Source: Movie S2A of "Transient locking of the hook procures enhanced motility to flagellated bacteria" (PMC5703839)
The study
The authors film fluorescently labelled flagellar filaments of bacteria swimming in restrictive media (soft agar and a water-based liquid crystal) to learn how the cells change swimming direction. The rotation direction is inferred from filament shape: a left-handed 'normal' helix means counterclockwise (CCW); right-handed 'curly' or 'semi-coiled' shapes mean clockwise (CW).

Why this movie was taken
It is one of the liquid crystal recordings. The medium (about 12 wt% DSCG) keeps movement along one axis, which simplifies analysis. The cell is Salmonella strain EM800, which has a normal motor but only one flagellum. The filament protein FliC carries a cysteine labelled with an Alexa Fluor dye (488 or 546; which one is not stated), shown green. Single panel, 100x fluorescence microscopy, 2 ms exposure, about 33 frames per second; printed clock 0.00 to 9.24 s. The circular arrow at left probably marks the filament's rotation direction (not confirmed). No scale bar is evident in the supplied frames.

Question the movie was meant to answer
How do the filament's shape and position, and the cell's movement, behave over time, and how do they relate to rotation direction?

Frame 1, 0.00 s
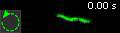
This Salmonella cell swims with a single flagellum: a rotary motor in the envelope, powered by ion flow, turns a flexible hook and a long helical filament of FliC. Only FliC carries dye, so the cell body is dark and its end of the filament cannot be identified yet. From other work, CCW rotation keeps the filament a left-handed normal helix that pushes the body ahead of it. When phosphorylated CheY binds the motor's switch, rotation turns CW and the torque can flip FliC subunits into packings that make right-handed semi-coiled or curly helices. In multiflagellated cells this breaks up the bundle and causes a tumble. With one filament there is no bundle to disrupt, and the liquid crystal limits reorientation, so the movie can test how a motor switch alone alters filament shape and travel along one axis.

At the start, the filament is extended in shallow, long waves, nearly two turns, without the tight turns expected of a curly form. That fits the normal helix, so the motor is probably turning CCW; the arrow also points counterclockwise, if it does mark rotation. The projection alone does not show handedness, and a single frame cannot reveal whether, or which way, the cell is swimming.

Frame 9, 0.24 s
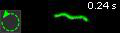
The motor is spinning the filament as a rigid screw, and the cell swims slowly along the filament's axis. The helix keeps its length and shallow waves, so no polymorphic switch has occurred, but its crests shift a little each frame toward one end while the whole filament advances by under a tenth of its length the opposite way. Waves running rearward push fluid back and drive the cell forward.

If this is the left-handed normal helix turning CCW, waves travel from hook to tip, so the unseen body is probably at the leading end, pushed by its filament. A CW-turning normal helix towing a trailing body would look similar, as handedness remains unresolved.

The crests make about 1.3 turns in 0.24 s, or five to five and a half turns per second, far slower than free filaments in water and plausible under heavy viscous load, although sampling at 33 frames per second could alias much faster rotation.

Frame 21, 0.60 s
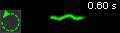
The motor keeps turning without a visible switch, and the filament continues to work as a rigid screw. Over 0.36 s its crests travel steadily toward the trailing end, passing off there as new ones appear at the leading end, while the whole filament advances about an eighth of its length in the same direction as before. Length and wave spacing hold at close to two turns, so FliC has probably stayed in one packing; changes in the end profiles reflect rotation phase.

Corrected for travel, the crests imply roughly four to five turns per second, with an advance of only about 15% of a wavelength per turn. The filament therefore slips through the medium far more than a corkscrew in a solid would, as expected when viscous drag balances thrust. If the pitch is the normal helix's known 2.3 µm or so, speed is about 1.5 µm/s. Steady running fits continued CCW pushing, but handedness and the body's end remain unseen, and aliasing could still hide faster rotation.

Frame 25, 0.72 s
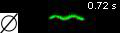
The motor slows and then appears to stop briefly, and the cell slows with it. Up to 0.69 s the crests still run toward the trailing end, at roughly three turns per second once corrected for travel, slower than the earlier four to five; in the final frame they barely move and the filament ends hold their place. The marker also changes to a struck-through circle. In the study's companion recordings the same sign appears for a fraction of a second, often while a filament folds or changes shape, so it probably means that no rotation direction is assigned rather than that the motor has stopped. At this scale viscosity leaves no coasting, so thrust ends when rotation does.

The filament keeps its length and nearly two shallow waves, so the subunits have not visibly repacked: slowing alone has not changed the helix. Reversing from CCW to CW must take a motor through zero speed, so this may be the start of a switch. A mechanical snag in the liquid crystal is an alternative, and one frame interval is short evidence for a true pause.

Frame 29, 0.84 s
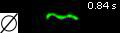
The filament no longer behaves as a rigid turning screw. Over 0.12 s both ends and the crests shift the same way along the axis, by roughly a tenth of the filament's length, with almost no wave travel along it. The rotation pause therefore continues, yet the filament keeps moving forward. Motion without a propagating wave is hard to attribute to steady screw thrust; the body, a change in filament shape or local flow of the liquid crystal may be moving it.

The helix also begins to deform. The end facing the motion bends into a tighter hook, its neighbouring half-wave shortens, and the opposite end draws in, leaving the projected filament about 10% shorter. Reversed motor torque could be straining the filament or starting FliC repacking, which would begin near the hook. If so, the bent end may be the body's end. Residual rotation or tilt out of focus could look similar, and no clear curly or semi-coiled form has appeared.

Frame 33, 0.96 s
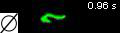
The filament is folding back on itself, probably repacking from its base into a right-handed form. The end that bent earlier stays nearly still or drifts slightly rearward, while the bend moves forward past it and the opposite end is drawn in about twice as far, by roughly 40% of the original filament length in 0.12 s. Filament is thus passing from the long, still wavy limb into the short, tightly curved one, far faster than the earlier swimming.

The nearly fixed end is therefore probably the hook, with the dark body ahead of it. CW torque would convert FliC near the motor first and lay that part forward alongside or around the body, as semi-coiled filaments do in other work. The thickened bend could be a wide coil. Buckling against the liquid crystal, or a free tip folding as a body pushes from the other end, remains possible.

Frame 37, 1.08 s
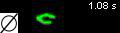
The filament keeps feeding through its fold, with one end held while the other is pulled in. The short limb's end stays almost fixed, the bend advances, and the long limb's end moves the same way about twice as far, with its largest step in the last frame interval. The limbs' combined length changes little, so the long limb shortens mainly because filament passes around the bend; they are now nearly equal.

This pulley-like motion supports the hook lying at the fixed end, probably held by a body that is barely moving, although the body remains unseen. The filament may be flipping toward the body's other side, which could let later rotation drive travel the opposite way.

The thickened bend has opened into a single wide arc, weakening my suggestion of a coil there. The arc could be the first part of a large-diameter semi-coil laid down by CW torque, but no repeated turns show handedness. Elastic buckling of an unconverted filament remains possible, and rotation cannot be read from this shape.

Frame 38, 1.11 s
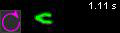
The motor is now probably turning clockwise, with the filament near the end of its fold. The authors' marker changes from the struck-through circle to an arrow that appears to run clockwise. Since they infer rotation from filament shape, it is their reading of this form, not independent evidence.

In this one frame interval the bend advances and sharpens from a wide arc to a narrower point, while the formerly longer limb's end is drawn in about two to three times as far. The other limb's end holds or slips slightly rearward, making it marginally longer. A pulley doubles the far end's travel, and any slip of the held end adds to it, so this continues the same transfer and still favours a hook at that held end.

CW torque may have laid converted, semi-coiled FliC forward along the unseen body. However, no repeated right-handed turns are resolved, and rotation of an open loop could also change the limbs' apparent lengths. Reversed swimming is not yet visible.

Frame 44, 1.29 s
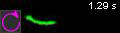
The filament has almost completed its turn-over and now lies mostly on the opposite side of its probable hook. Over 0.18 s the drawn-in limb shortens to a small bent end while the other lengthens: its free end moves about twice as far as the advancing bend, faster after 1.17 s. What was the trailing tip now points in the original swimming direction, with the presumed hook at the rear. The contour stays roughly the same, so filament has been laid over rather than lost.

If the body still lies ahead of the hook, the filament now runs alongside or around it, as expected for a CW-driven semi-coil. A right-handed helix turning CW would send waves toward its tip and push the cell backward. The hook end's slip rearward, about a tenth of the filament's length, could be the start of this reversal, though extension alone may explain it. The single shallow arc shows no coils, so semi-coiled packing and wrapping remain unproven.

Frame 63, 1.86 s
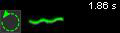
The cell is now swimming backward, and its motor probably returns to CCW near the end of the interval. After the last bend straightens, both filament ends move opposite to the original run, with the presumed hook leading. They cover about a tenth of the filament's length in 0.3 s, similar to the first run. This makes the earlier suspected reversal real, and fits a CW-turning right-handed helix pushing toward its hook. The filament is then a nearly straight band in which the long waves have lost about five-sixths of their height. A rigid normal helix would show its waves in every rotation phase, so FliC has probably left the normal packing; the band may be an unresolved semi-coil or curly helix, though no coils or wrapping are clear. A companion liquid crystal recording shows the same sequence of fold, straight band and restored waves.

The marker returns to the dashed CCW arrow at 1.71 s. Long waves reappear along the filament in the next frame, look strongest near the tip at 1.74 s and near the hook at 1.77 s, and run throughout by 1.80–1.86 s, while projected length grows by about 10%. FliC has probably repacked into the normal form within about 0.1 s. The uneven frames do not reveal whether this spread from base to tip. The hook end keeps advancing in the reversed direction, as expected if the filament still lies on its new side.

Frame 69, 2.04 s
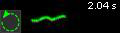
The cell is now in a second steady run, opposite in direction to the first, with its filament again turning as a normal-like screw. Crests travel continuously from the leading end, the presumed hook, toward the trailing tip, while both ends advance about 7% of the filament's length in 0.18 s. Length and wave spacing hold at about two shallow waves, so repacking is probably complete.

Corrected for travel, the filament makes about one turn, averaging 5–6 per second, and advances roughly 13% of a wavelength, close to the first run. Wave travel is fastest between 1.95 and 2.01 s, and the clearest forward step ends that phase, so thrust seems to follow rotation. Restored CCW torque has therefore not restored the original heading: a left-handed helix still pushes toward its hook, but now from the cell's other side. Handedness and the body remain unseen; the match in shape with the first run is the main support.

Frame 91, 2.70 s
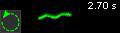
The cell continues its second run with the presumed hook leading, then stops briefly as its motor apparently stops, and rotation is returning by the end of the interval. Until about 2.49 s the filament advances roughly 17% of its length while crests pass rearward at about four turns per second. That is again about 15% of a wavelength per turn, so the reversed run has the same slippage as the first.

From 2.49 to 2.61 s crests and ends hold almost completely still; from 2.64 s the crests move rearward again, reaching four to five turns per second at 2.70 s. Rotation and travel fading together support screw thrust as the drive rather than drift of the liquid crystal.

Projected length and nearly two shallow waves persist, so FliC has probably kept its normal packing under CCW torque. The stop could be a motor pause or a snag on the medium; unlike the earlier stop, no fold follows, and the CCW marker is unchanged. A momentary gap near the leading end at 2.25 s probably reflects defocus.

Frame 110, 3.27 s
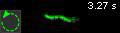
The motor, already restarting at 2.70 s, runs at full speed without switching, and the cell continues its second run with the presumed hook leading. The trailing tip advances about 18% of the filament's length in 0.57 s, near the speed of the first run; the dimming hook end appears to gain less. Crests run rearward in frame-to-frame steps of about a fifth of a wavelength, or about six turns per second, gaining roughly 8–10% of a wavelength per turn.

Nearly two shallow waves persist, so FliC has probably kept its normal packing under CCW torque, as the unchanged marker implies. A pause or snag therefore need not lead to a switch or fold.

From 3.09 s the filament's axis tilts slightly through successive rotation phases, perhaps following the liquid crystal or a wobbling body. The leading end's faint, broken signal at 3.27 s probably reflects defocus or compression, not repacking.

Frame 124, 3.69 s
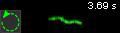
The cell extends its second run without a switch, and its motor keeps turning the filament as a screw. Both ends advance about 15% of the filament's length in 0.42 s, presumed hook still leading, at least as fast as in the previous interval. Crests run rearward throughout, at about 5–6 turns per second, and the cell gains about 13% of a wavelength per turn, so most of each turn is still lost to slip.

Nearly two shallow waves remain, consistent with FliC in its normal packing and the unchanged CCW marker. The leading end is bright again by 3.42 s, supporting transient defocus or compression rather than repacking. The axis stays tilted through different rotation phases, so the filament is probably following a slightly different path in the liquid crystal; a phase-locked wobble is less likely.

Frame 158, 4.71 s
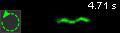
The cell continues its second run with no visible switch, but its motor turns more slowly on average. Both ends gain about 23% of the filament's length in 1.02 s, presumed hook still leading, slower than in the previous interval. Crests still run rearward, by just over three turns in all, or about three per second, so the advance per turn is little changed, near 13% of a wavelength. Between about 3.75 and 3.93 s rotation drops to roughly 1.5 turns per second and the ends gain almost nothing, then both resume. Rotation again sets the pace of travel.

By about 4.1 s the filament's axis has levelled, so the earlier tilt was temporary; the liquid crystal's alignment probably steers the cell back onto the common axis. Around 4.14–4.5 s the tip half dims and blurs and the filament looks shorter, which makes rotation less certain there, but by 4.71 s length and nearly two shallow waves have returned. That recovery favours a brief excursion out of focus over FliC repacking. The normal form and the unchanged CCW marker therefore still agree, although handedness remains unseen.

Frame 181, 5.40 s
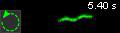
The cell's second run is interrupted by what looks like an aborted fold. Crests run rearward until about 4.86 s, then stop and shift toward the leading end by about a quarter of a wavelength over 0.09–0.12 s. The trailing tip is drawn in the same way while the presumed hook end stays put and curls tightly; by 5.01 s the tip has sprung back, the curl has opened and crests run rearward again. The first fold also began with a curl at the hook end and an indrawn tip. A brief loss or reversal of motor torque, too short to carry the filament over, would explain this; a snag straining the filament is the alternative. Handedness is unseen, and the CCW marker does not change.

The rest of the interval is ordinary swimming: after 5.01 s the filament turns at about four per second and gains about a tenth of a wavelength per turn. Because of the interruption, both ends gain only about 7% of the filament's length in 0.69 s. Travel and rotation therefore fall together, as in the stop around 2.5 s. Nearly two shallow waves persist, so FliC has probably kept or quickly regained its normal packing. By 5.16–5.40 s the axis is tilted again through different phases, so the medium's alignment guides the cell only loosely.

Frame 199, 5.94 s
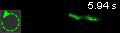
The cell has regained its pace with no clear switch, because its motor turns faster and without interruption. Crests run rearward in every frame, at between five and six turns per second against about three on average before. The trailing tip advances about 20–25% of the filament's length in 0.54 s, but the presumed hook end only about 10%, so part of the tip's advance is apparent shortening rather than travel. The gain is about 9% of a wavelength per turn. Rotation and travel recover together, so no easing of the liquid crystal's resistance is needed to explain it.

The filament's axis swings through level to the opposite tilt, so the cell is probably being reoriented slightly. By 5.94 s the filament looks 10–15% shorter, dimmer and interrupted midway. Tilt out of focus is likeliest, and compression clips the leading end earlier. A similar shift and shortening preceded the first fold, so early FliC repacking is possible, but no fold or tighter coil is visible and the CCW marker persists.

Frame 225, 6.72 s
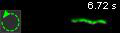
The cell continues its second run without a switch, and the filament regains its full waveform. By 6.60–6.72 s it is again continuous and at least 10% longer, with nearly two shallow waves. That recovery makes tilt or defocus the likely cause of the earlier shortening and weakens my suggestion of early FliC repacking; the CCW marker is unchanged.

The presumed hook end advances about a quarter to a third of the filament's length in 0.78 s and the trailing tip roughly half as much, the reverse of the previous interval. Foreshortening now opens out again, so neither end alone gives the travel; across both intervals the ends agree, at about 40% of the filament's length in 1.3 s.

The motor keeps turning: crests run rearward frame by frame at four to five turns per second. Mean travel is about 11% of a wavelength per turn, so slip remains high but close to the rest of the run. The axis returns nearly to level, as expected if the liquid crystal realigns the cell.

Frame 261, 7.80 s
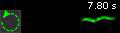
The cell continues its second run without a switch, but its motor stops for about 0.2 s partway through. Both ends gain about 25% of the filament's length in 1.08 s, presumed hook still leading. Crests run rearward until about 7.08 s, then stand still until about 7.29 s, with a slight shift toward the leading end; the filament gains nothing during the stop. Rotation then resumes at about four turns per second, and travel with it, at roughly 15% of a wavelength per turn.

During the stop the leading end curves more strongly and the filament looks slightly shorter, a weaker version of the change around 4.9 s. Both fade as rotation resumes, so brief strain near the hook is likelier than lasting FliC repacking. A motor pause, a short loss of torque or a snag could each cause it.

Nearly two shallow waves and the CCW marker persist. The axis tilts by 7.44–7.62 s and partly levels by 7.80 s, probably reflecting loose guidance by the liquid crystal.

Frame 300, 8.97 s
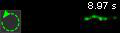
The cell's second run nearly stops because its motor nearly stops, with no visible switch. Until about 8.4 s crests run rearward at about 3.5 turns per second and the trailing tip gains about 8–9% of the filament's length, less per turn than earlier. From then on the filament makes less than half a turn in 0.57 s, and for 0.3 s from 8.46 s it hardly turns at all. The tip then drifts slightly back, while the presumed hook end makes little or no net progress. The backward drift is small and could reflect uneven fading of the tip, so it is not evidence of reversal.

The crests slow progressively from frame to frame rather than jumping to a standstill, so a real halt is likelier than fast rotation that happens to look frozen. Travel ends with rotation, as in the stops around 2.5 and 7.2 s. The movie does not show whether the motor paused or a snag stalled it.

By 8.97 s the leading part is broken, with a faint spot still near the former leading end. The filament therefore probably still reaches there, partly lost to defocus or compression. No fold or tighter coil appears and the CCW marker persists, so FliC repacking has no clear support.

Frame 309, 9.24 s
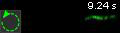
The cell's second run ends almost at rest, with its motor turning only very slowly. Crests creep rearward by about a sixth of a turn in 0.27 s, whereas four to five turns per second would carry them more than a full wavelength. Both ends stay put within flicker. The body is therefore not simply held while rotation continues; rotation itself has nearly ceased.

Signal returns in patches along the leading part, so the filament still reaches there. Its shallow outline shows no fold or tight coil, so FliC has probably kept its normal packing. The persisting CCW marker would then describe helix form more than active turning.

The movie thus shows one completed switching episode, around 0.8–1.8 s: the filament turned over, and the restored normal-like form then drove the cell the opposite way. The curl near 4.9 s looks like a second attempt that failed. The body, handedness and any wrapping remain unseen.

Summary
A rotary motor in the envelope turns one helical FliC filament through a flexible hook. A left-handed normal helix turned CCW pushes the body. CW torque can repack FliC into right-handed forms.

From 0 to about 0.7 s, the filament turned as a normal-like screw at four to five turns per second and the cell swam slowly, slipping heavily. Rotation then paused, and from about 0.8 s the filament bent near its leading, probably hook, end. It fed through the fold until about 1.3 s and came to lie on the hook's opposite side. Probable CW rotation then moved the cell backward while the long waves were almost absent. From 1.71–1.80 s they returned, suggesting repacking to normal under CCW torque.

The second run, to 9.24 s, kept the new direction, with the presumed hook leading. The cell covered about one and a half filament lengths, gaining about 12% of a wavelength per turn. Rotation and travel stopped together at 2.49–2.61 s, about 4.9 s and 7.08–7.29 s, and almost ceased from about 8.4 s, with no completed switch. The CCW marker is the same dashed arrow in both runs, so its dashing signals no special state.

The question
The movie answers partly. It clearly shows shape, position and travel changing together: a normal-like filament in the first run (0.00–0.60 s), turn-over (0.84–1.29 s; see 0.96 s), a nearly straight band during backward movement (about 1.35–1.7 s), then a normal-like filament driving the cell opposite to its first heading (2.04–8.4 s). Both long runs carry the CCW marker, so direction depends on which side of the cell the filament lies as well as on rotation.

The link to rotation is not independently tested. The authors infer rotation from shape, I could not resolve handedness or semi-coiled turns, and the dark body leaves hook position and wrapping inferred.

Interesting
1. The cell stops only when its filament stops turning, and travel resumes with rotation. This points to motor pausing or stalling more than to a held body with a slipping screw. I am fairly sure of the match and of the rearward wave direction, less sure of the cause; a snag could stall the motor too. Film with the body labelled, at several DSCG concentrations.

2. Around 4.9 s the hook end curls and the tip is drawn in by over a tenth of the filament's length, then both spring back within about 0.15 s. It resembles the start of the first fold, so it may be a switch too brief to turn the filament over. Confidence is moderate, because mechanical strain could look the same. Faster filming of many cells could show how long CW torque must last for a turn-over.

3. The filament feeds round its fold while one end stays almost fixed (0.96–1.29 s), then lies nearly straight. A compliant hook and local FliC repacking could let it turn over without the cell turning. In E. coli swarms, jammed cells lacking CheY also reverse as their filaments roll to the other end, but in the normal form throughout [PMC7326100]. Here the long waves almost vanish, which favours repacking over buckling alone. I am fairly sure of the motion, less of its cause. Compare stiffened hooks and polymorphism-locked FliC, with the body labelled.

